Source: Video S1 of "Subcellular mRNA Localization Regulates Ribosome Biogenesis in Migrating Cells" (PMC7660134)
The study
The authors ask where mRNAs coding for ribosomal proteins are located in migrating human cells, and what controls this. One part tests the 5′TOP motif, a pyrimidine stretch at the 5′ end of these mRNAs, using an MS2 reporter in living MDA-MB231 breast cancer cells.

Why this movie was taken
It is part of checking that the reporter is inducible. The cells carry rtTA, MCP-GFP and a doxycycline-inducible β-globin reporter with the L32 5′TOP motif (wild type if Video S1, mutant if Video S3) and 12 MS2 repeats. MCP-GFP (shown in grey) binds MS2 repeats, so it can report the reporter mRNA when that is made. No doxycycline was added here. Single panel, spinning disk confocal, 100× magnification, one frame every 200 ms for 10 s. No scale bar or clock is visible in the frames supplied.

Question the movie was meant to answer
How is the MCP-GFP signal distributed in these cells without doxycycline, and does it change over several seconds?

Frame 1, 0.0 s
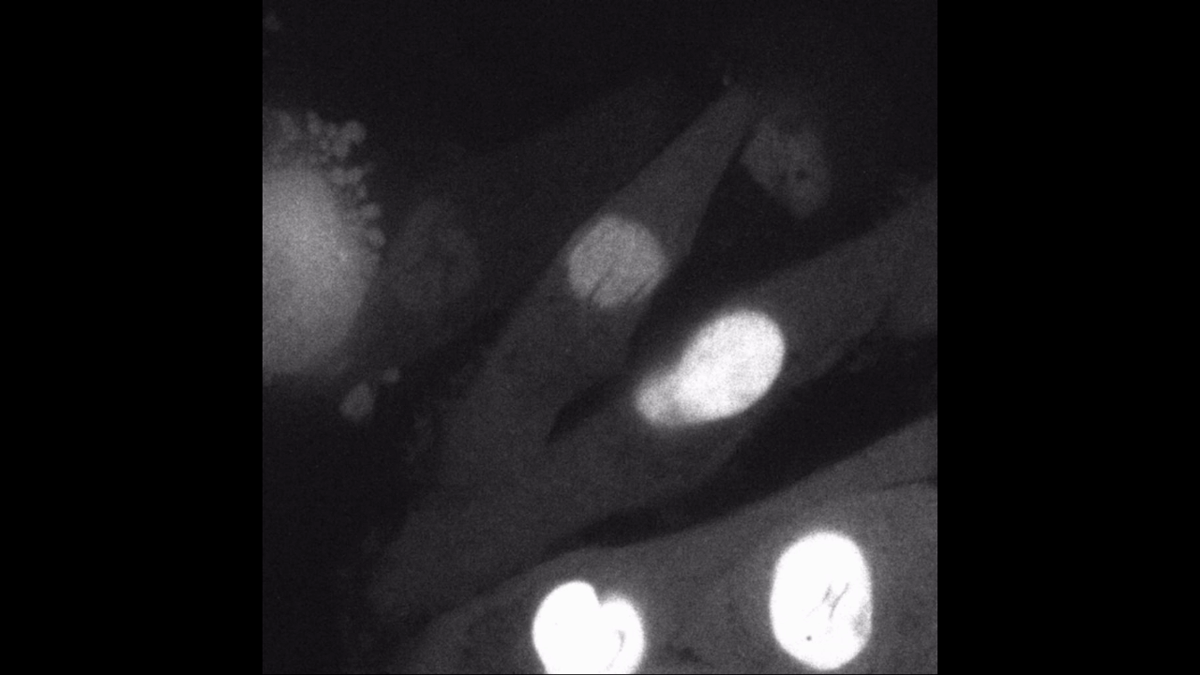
These migrating-type breast cancer cells carry a two-part mRNA detector. When doxycycline is present, rtTA binds the reporter's promoter and switches on transcription; MCP-GFP then binds the MS2 hairpins as coat-protein dimers, so an mRNA with 12 repeats can gather enough GFP to appear as a diffraction-limited spot moving through the cytoplasm. Here doxycycline is absent, so rtTA should leave the promoter largely silent, and the movie tests what MCP-GFP does with little or no target.

The cells hold most of their MCP-GFP in the nucleus, with a weaker, mostly smooth pool filling the elongated cytoplasm. That pattern fits unbound protein, probably imported through a nuclear localization signal, as in many MCP-GFP designs; this keeps cytoplasmic background low so exported mRNAs can stand out [PMC6913125]. One small, faint speck stands out in the cytoplasm beside the moderately expressing nucleus; one frame cannot tell whether it is an mRNA, a vesicle or noise. Expression differs widely between neighbours, from barely visible nuclei to saturated ones, where a transcription site could be hidden. Thin dark lines within several nuclei are probably envelope folds that exclude the protein, and some nuclei are lobed. One cell is rounded with surface blebs, perhaps stressed, dying or dividing.

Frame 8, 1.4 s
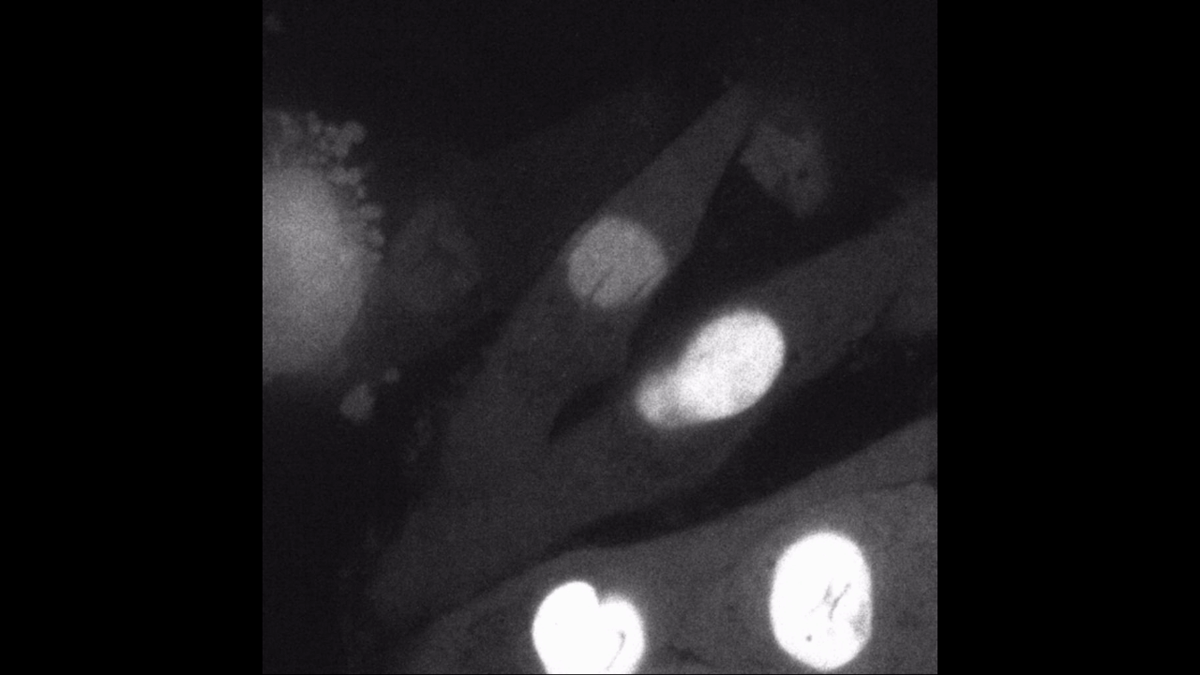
The cells keep MCP-GFP in the same partition, high in the nucleus and low in the cytoplasm, and most of the cytoplasm stays smooth, as expected for a largely unbound pool. The moderately expressing cell is an exception: the faint speck beside its nucleus persists through about the first second, roughly 40% above the surrounding cytoplasm, and shifts only slightly, and a second speck appears nearby at about 1 s. Single mRNAs typically diffuse slowly enough to be followed over several 200 ms frames (about 0.1 µm²/s in other human cells [PMC6913125]), whereas free MCP-GFP blurs into an even haze. These specks could therefore be rare reporter mRNAs from a leaky promoter, but small fluorescent vesicles or MCP-GFP aggregates would look similar.

The nuclei hold their lobes and dark lines in place, so these are stable structures, consistent with envelope folds, while most of the fine grain inside the nuclei changes at random, as noise would. The moderately expressing nucleus is about 3% dimmer, probably from bleaching rather than export, since its cytoplasm does not brighten. The rounded cell's blebs shift only slightly, and 1.4 s is too short to tell whether they are active.

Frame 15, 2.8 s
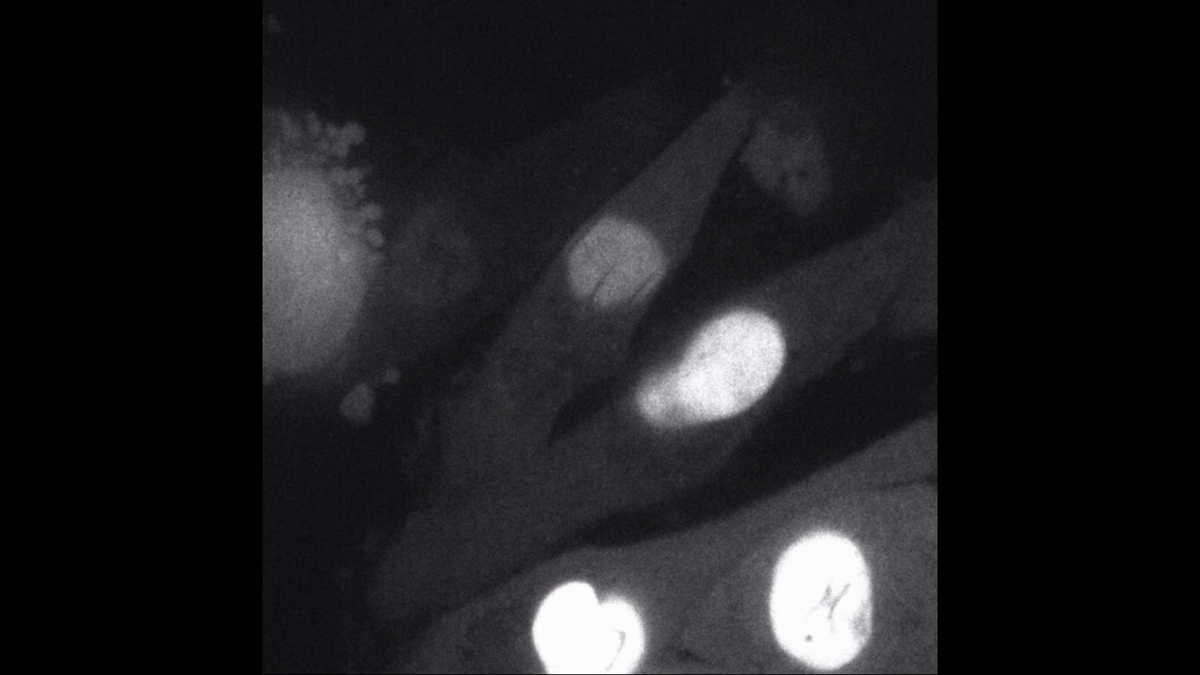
The cells hold the same MCP-GFP distribution through 2.8 s: the nuclei stay strongly filled and nearly all the cytoplasm stays smooth. This is probably a dynamic steady state rather than immobile protein. Free proteins of this size usually cross several micrometres within seconds, so diffusion should even out each compartment, while the nuclear envelope keeps the two pools apart. An MCP-GFP dimer, about 80 kDa, would leak through nuclear pores only slowly, so import plus slow exit could sustain the difference.

Two faint specks in the cytoplasm beside the moderately expressing nucleus can be followed for several frames, drifting only short distances, so the search for reporter mRNA is not quite empty; their identity remains open. Another faint speck, just beyond the tip of this elongated cell, flickers without travelling into the cytoplasm, so it is more likely a small protrusion or cell fragment than a reporter mRNA. The nuclear folds stay put. On the rounded cell, a thin bleb on the flank has started to draw in while one lower down creeps outward, a first hint that its surface is active.

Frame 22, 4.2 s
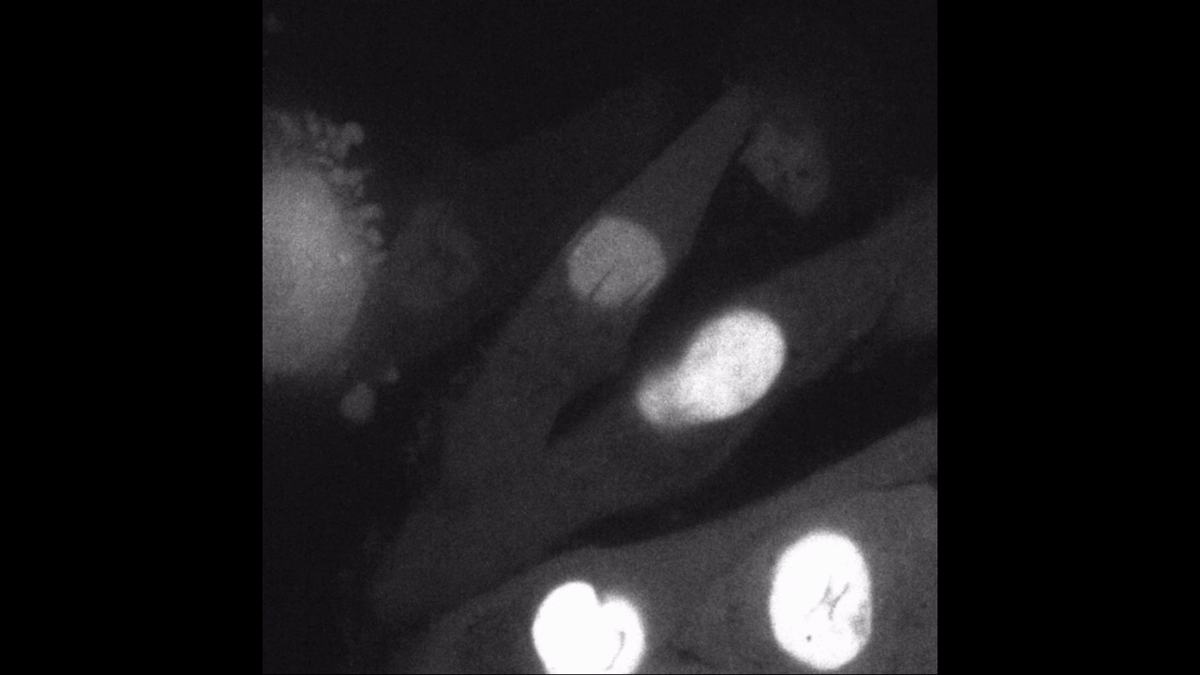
The cells still show little sign of reporter mRNA at 4.2 s: MCP-GFP stays concentrated in the nuclei, and the cytoplasm is smooth apart from one or two faint specks that linger beside the moderately expressing nucleus. The two unsaturated nuclei in the elongated cells are the most informative. In other MS2 systems, an active gene gathers several nascent transcripts and appears as a bright focus that stays nearly fixed for seconds. Neither nucleus holds an obvious focus and most of their grain keeps reshuffling, which fits a promoter that is silent or nearly so, although a weak site or one outside the focal plane could be missed.

The moderately expressing nucleus and the faint neighbouring nucleus are slightly dimmer than at 2.8 s. Loss shared across separate cells, without matching gain elsewhere, favours bleaching over export. The nuclear lobes and folds hold their shape, as does a small round void in one saturated nucleus, perhaps a fold seen end-on or an inclusion that excludes the protein. At the rim of the rounded cell, a new bleb has just begun to bulge from a gap between two existing ones, so this cell is actively blebbing.

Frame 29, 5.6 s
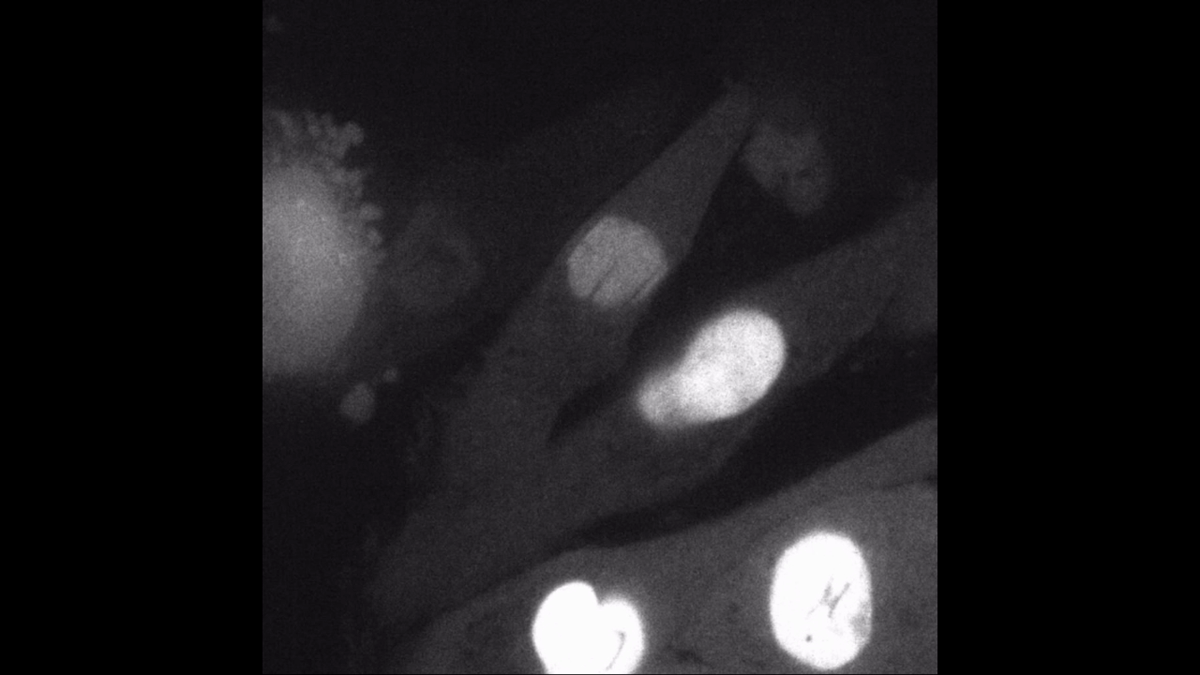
The rounded cell pushes out a new bleb: between 4.2 and 5.6 s the bulge at its rim swells to nearly its full height, carrying MCP-GFP with the cytoplasm that fills it. An adjoining large bleb slowly recedes meanwhile. Blebs generally form when membrane detaches from the actin cortex and internal pressure drives cytosol into it; expansion is fast and retraction, as the cortex rebuilds, is slower [PMC4632591; PMC7817837]. Active blebbing implies that this cell still generates pressure, but it does not decide between stress, division, death and bleb-based motility.

The elongated cells do not visibly change their MCP-GFP distribution. One faint speck keeps its place beside the moderately expressing nucleus, but no crowd of moving spots appears, so reporter mRNA is at most rare in the focal plane; the saturated nuclei remain uninformative.

The strongly expressing cells' cytoplasm contains small, blurred dark patches that stay in place. These are probably organelles or vesicles that exclude the soluble protein, which fits MCP-GFP filling the cytosol rather than coating structures. The main cell outlines and nuclear folds hardly shift, as expected, since migration usually takes minutes to become obvious.

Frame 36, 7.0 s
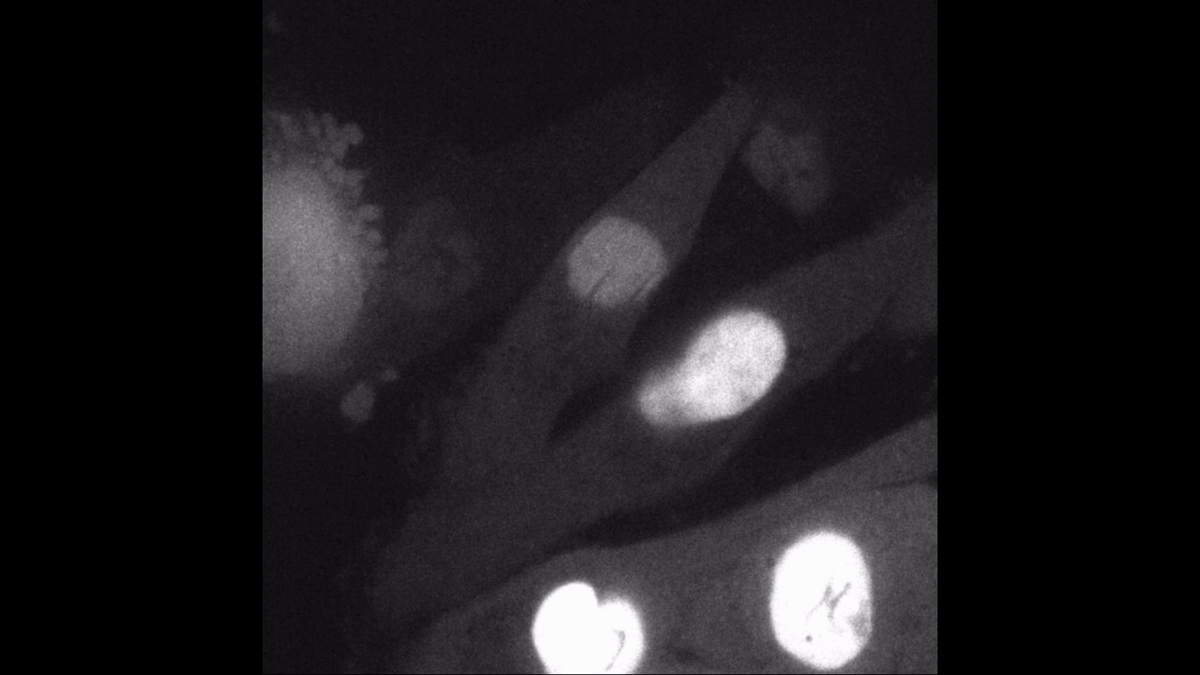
The cells keep the same MCP-GFP partition through 7.0 s, with no obvious focus in the two unsaturated nuclei and no crowd of spots in the cytoplasm; only brief, faint specks appear near the moderately expressing nucleus. This again fits a mostly unbound pool and little or no reporter mRNA in the focal plane.

The moderately expressing nucleus and the rounded cell are slightly dimmer, and the cytoplasm dims too rather than brightening. Net export should lower the nuclear signal and raise the cytoplasmic one, so gradual bleaching of all pools is the better explanation. The clipped nuclei could be losing signal too without showing it.

The faint nucleus beyond the elongated cell's tip keeps a few small dark patches in place, probably nucleoli or dense chromatin that partly exclude MCP-GFP. The folds in the moderate nucleus stay put with unchanged contrast. The rounded cell's new bleb stops growing soon after 6 s, roughly 2 to 3 s after it began, while the large bleb beside it keeps receding slowly.

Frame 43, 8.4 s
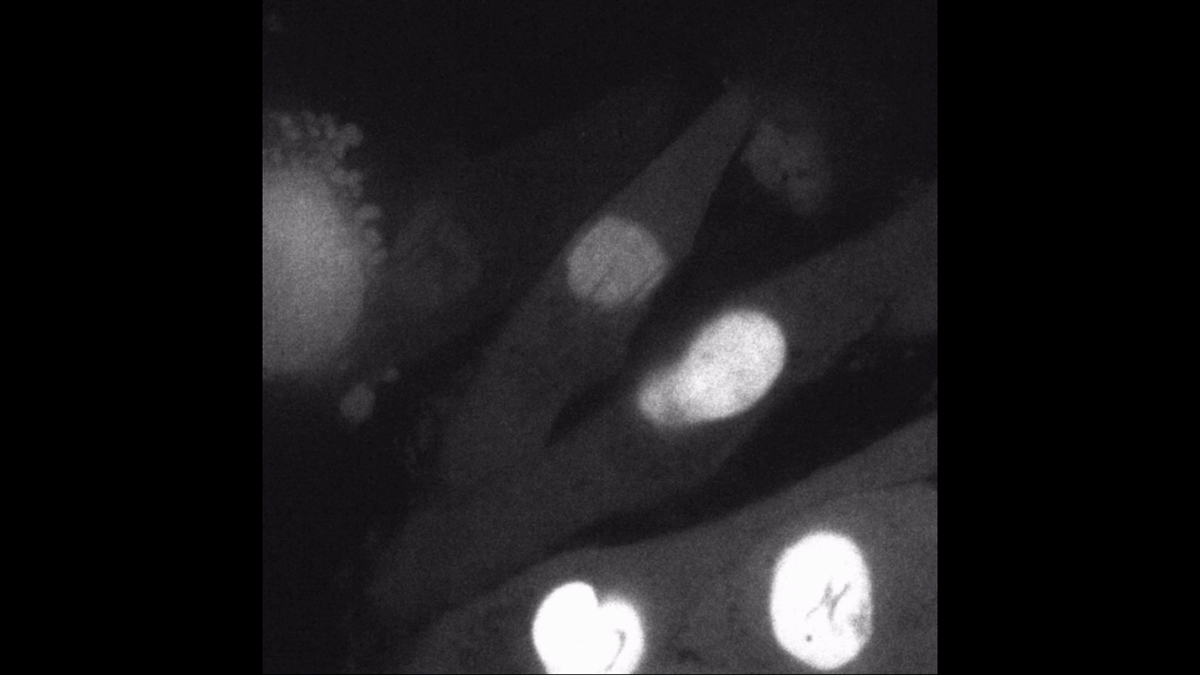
The cells keep MCP-GFP in the same nuclear-rich, cytoplasm-poor partition through 8.4 s. The moderately expressing nucleus now shows a faint bright point that keeps the same place over about a second, roughly a tenth above the surrounding nucleoplasm. It could be a weak transcription site, but a small pocket where chromatin lets in more free MCP-GFP is as likely, and a strong site should stand out far more. In the cytoplasm beside this nucleus a faint speck is again present. The pattern still fits a reporter that is off or nearly so, with largely unbound coat protein. The scarcity of spots cannot by itself show that the detector works: that needs the same cells with doxycycline.

The lobed nucleus keeps its smaller, dimmer lobe and the darker band where it meets the main body. The lobe is probably thinner or partly out of focus, with a fold at the junction, rather than a compartment filling or emptying, since its contrast with the main body holds steady over this interval.

The rounded cell's new bleb holds its size, neither growing further nor retracting. In other cells, retraction takes a minute or more [PMC4632591], so a pause here is expected.

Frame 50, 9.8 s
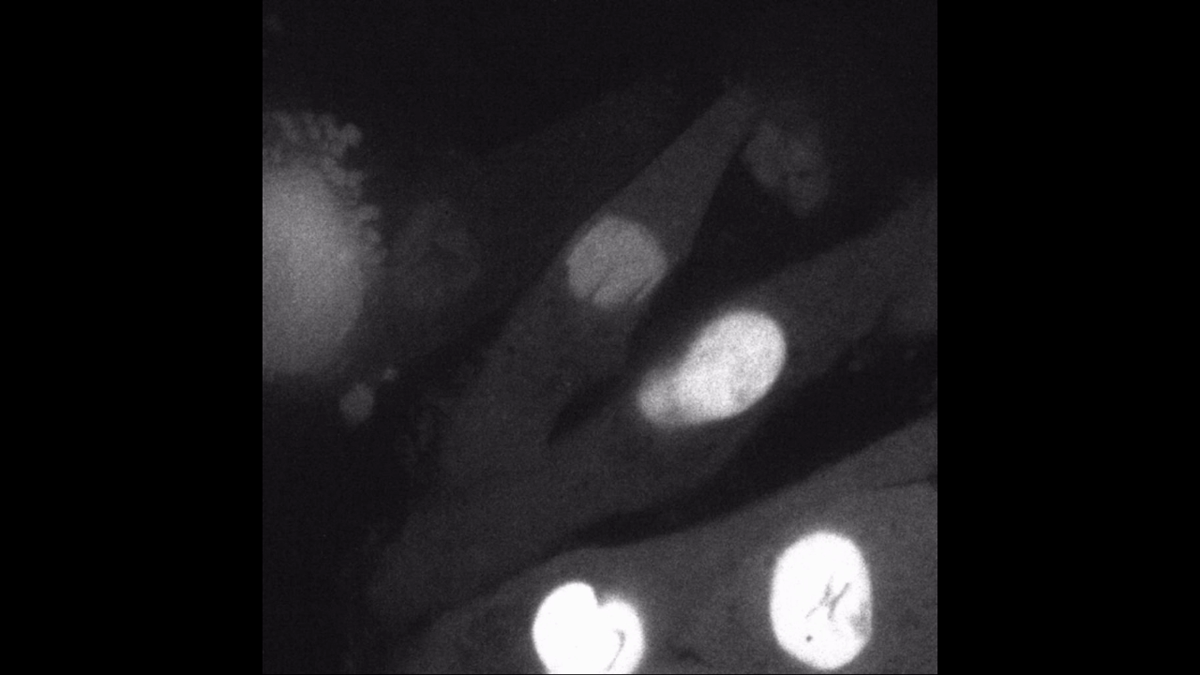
The cells near the end of the recording much as they began it: MCP-GFP stays concentrated in the nuclei and thin and mostly even in the cytoplasm. The exceptions are confined largely to the moderately expressing cell. A compact speck beside its nucleus, about 50% above the local cytoplasm, persists for more than a second and barely moves, and the faint point inside the nucleus remains weakly detectable. Such a slow speck could be a reporter mRNA, perhaps tethered, made by a leaky promoter; Tet-On systems can show basal activity without inducer [PMC9602432]. It could equally be a fluorescent vesicle or a coat-protein aggregate. Overall, the stable distribution is best explained by mostly unbound coat protein and a promoter that is silent or nearly so. With so few candidates to follow, the cells reveal nothing about how the 5′TOP motif directs mRNA, and wild-type and mutant reporters could look alike here.

The moderately expressing nucleus keeps its folds in the same places. The rounded cell's new bleb still stands, while the large bleb beside it and others along the flank have drawn in slightly.

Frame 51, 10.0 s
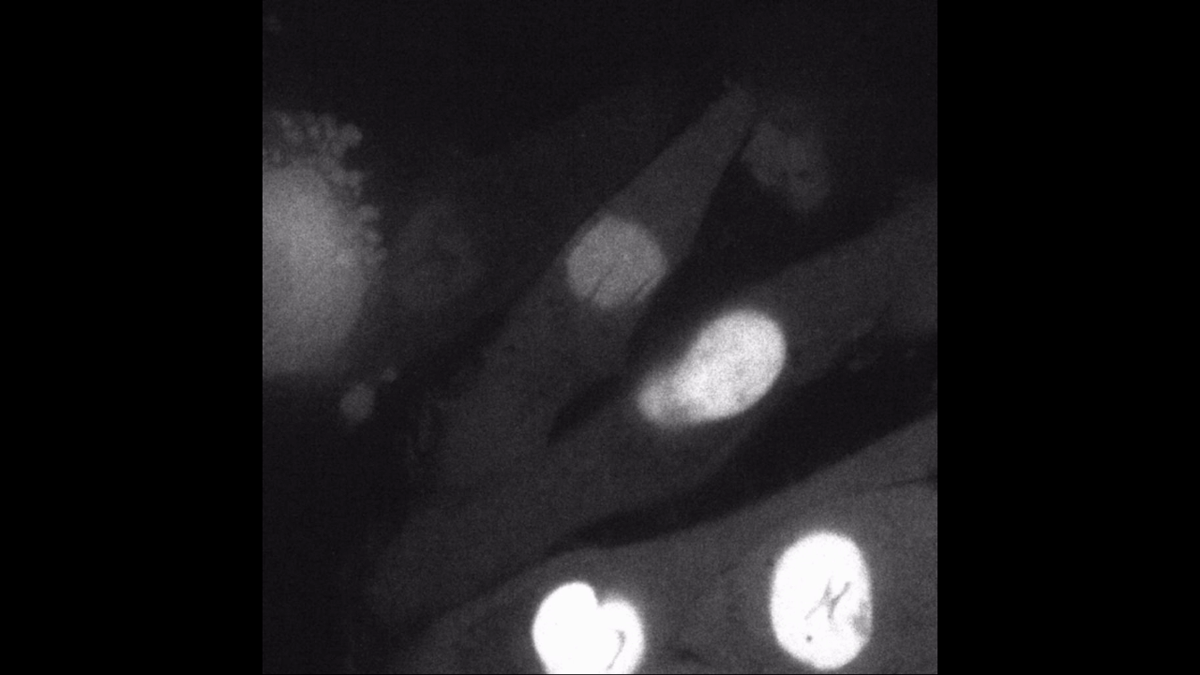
The cells did not visibly change in this last 0.2 s. MCP-GFP stays concentrated in the nuclei and mostly smooth in the cytoplasm, and neither unsaturated nucleus gains a strong focus that could mark active transcription. The faint speck beside the moderately expressing nucleus is still there, in almost the same place, so it outlasts the noise that renews itself in every frame. The conclusion is unchanged: a stable, mostly unbound pool with little, though perhaps not zero, reporter mRNA.

The moderately expressing nucleus keeps its brightness to well within 1% and its folds keep their contrast, as expected, since neither export of the coat protein nor envelope remodelling should be noticeable this quickly. Fine grain in the lobed nucleus reshuffles while its outline and junction stay put, as expected from noise over a diffuse protein pool.

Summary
The cells carry a two-part mRNA detector. With doxycycline, rtTA should switch on a reporter whose 12 MS2 repeats gather MCP-GFP into a visible spot. Without it, little reporter should be made, leaving MCP-GFP mostly unbound. At 0.0 s, MCP-GFP is concentrated in the nuclei and spread thinly and mostly smoothly through the cytoplasm. Nuclear import, balanced by slow exit, probably maintains this difference, although the movie does not test it.

The same partition persists to 10.0 s. Nearly all the cytoplasm stays smooth, but a few faint specks appear, mainly beside the nucleus of the moderately expressing cell. The clearest two are 40–50% above the local cytoplasm and last about a second or more (near 0–1 s and 8.6–10 s), barely moving. This nucleus also holds a faint fixed point, clearest at 7.2–8.4 s. Nuclei and cytoplasm dim together, by roughly a tenth after background subtraction, so bleaching is a better explanation than export. The main cell outlines and nuclear lobes stay nearly fixed, so no migration is evident. The rounded cell, however, blebs actively: a new bleb emerges at about 3.6–4.2 s, stops growing soon after 6 s and then holds, while a neighbouring bleb slowly recedes.

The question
Without doxycycline, MCP-GFP is mainly nuclear, with a weak, nearly even cytoplasmic pool, and this distribution does not change over 10 s apart from modest dimming. The movie answers this descriptive question clearly.

It only partly tests whether the reporter is off. The scarcity of spots fits a silent or nearly silent promoter. The few specks could be mRNAs from leak, but vesicles or coat-protein aggregates are not excluded, and transcription sites in saturated nuclei could be missed. In two companion movies, probably with doxycycline, the cytoplasm is filled with grainy signal that carries over between frames much more strongly than here, which supports induction and shows that abundant spots would have been noticed. The movie cannot reveal what the 5′TOP motif does or distinguish the wild-type from the mutant reporter.

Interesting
First, the specks and the faint nuclear point occur mainly in one cell. I am confident that the clearest specks are real objects, but not that they are mRNA; the nuclear point is less certain. If they report leak, single-molecule FISH for the reporter should label them, and they should be absent in cells with MCP-GFP but no reporter; an empty colour channel would expose autofluorescent vesicles.

Second, several nuclei are lobed or crossed by thin dark lines, probably envelope folds that exclude MCP-GFP. I am confident that they are real structures, but less sure that they are folds. In fixed cells of this line about 80% of nuclei are crumpled or lobulated, with vimentin gathered at the concavities [PMC11647624]. Z-stacks with lamin, DNA and vimentin labels, before and after actomyosin inhibition, would test this.

Third, the rounded cell's new bleb swells within 2 to 3 s while others recede slowly, of which I am confident. Fast expansion and slow retraction match pressure-driven blebs elsewhere [PMC4632591; PMC7817837]. The cell could be dying, dividing or moving by blebs; I cannot tell which. DNA and actin labels, annexin V, myosin inhibition and a longer z-stack movie would separate these.

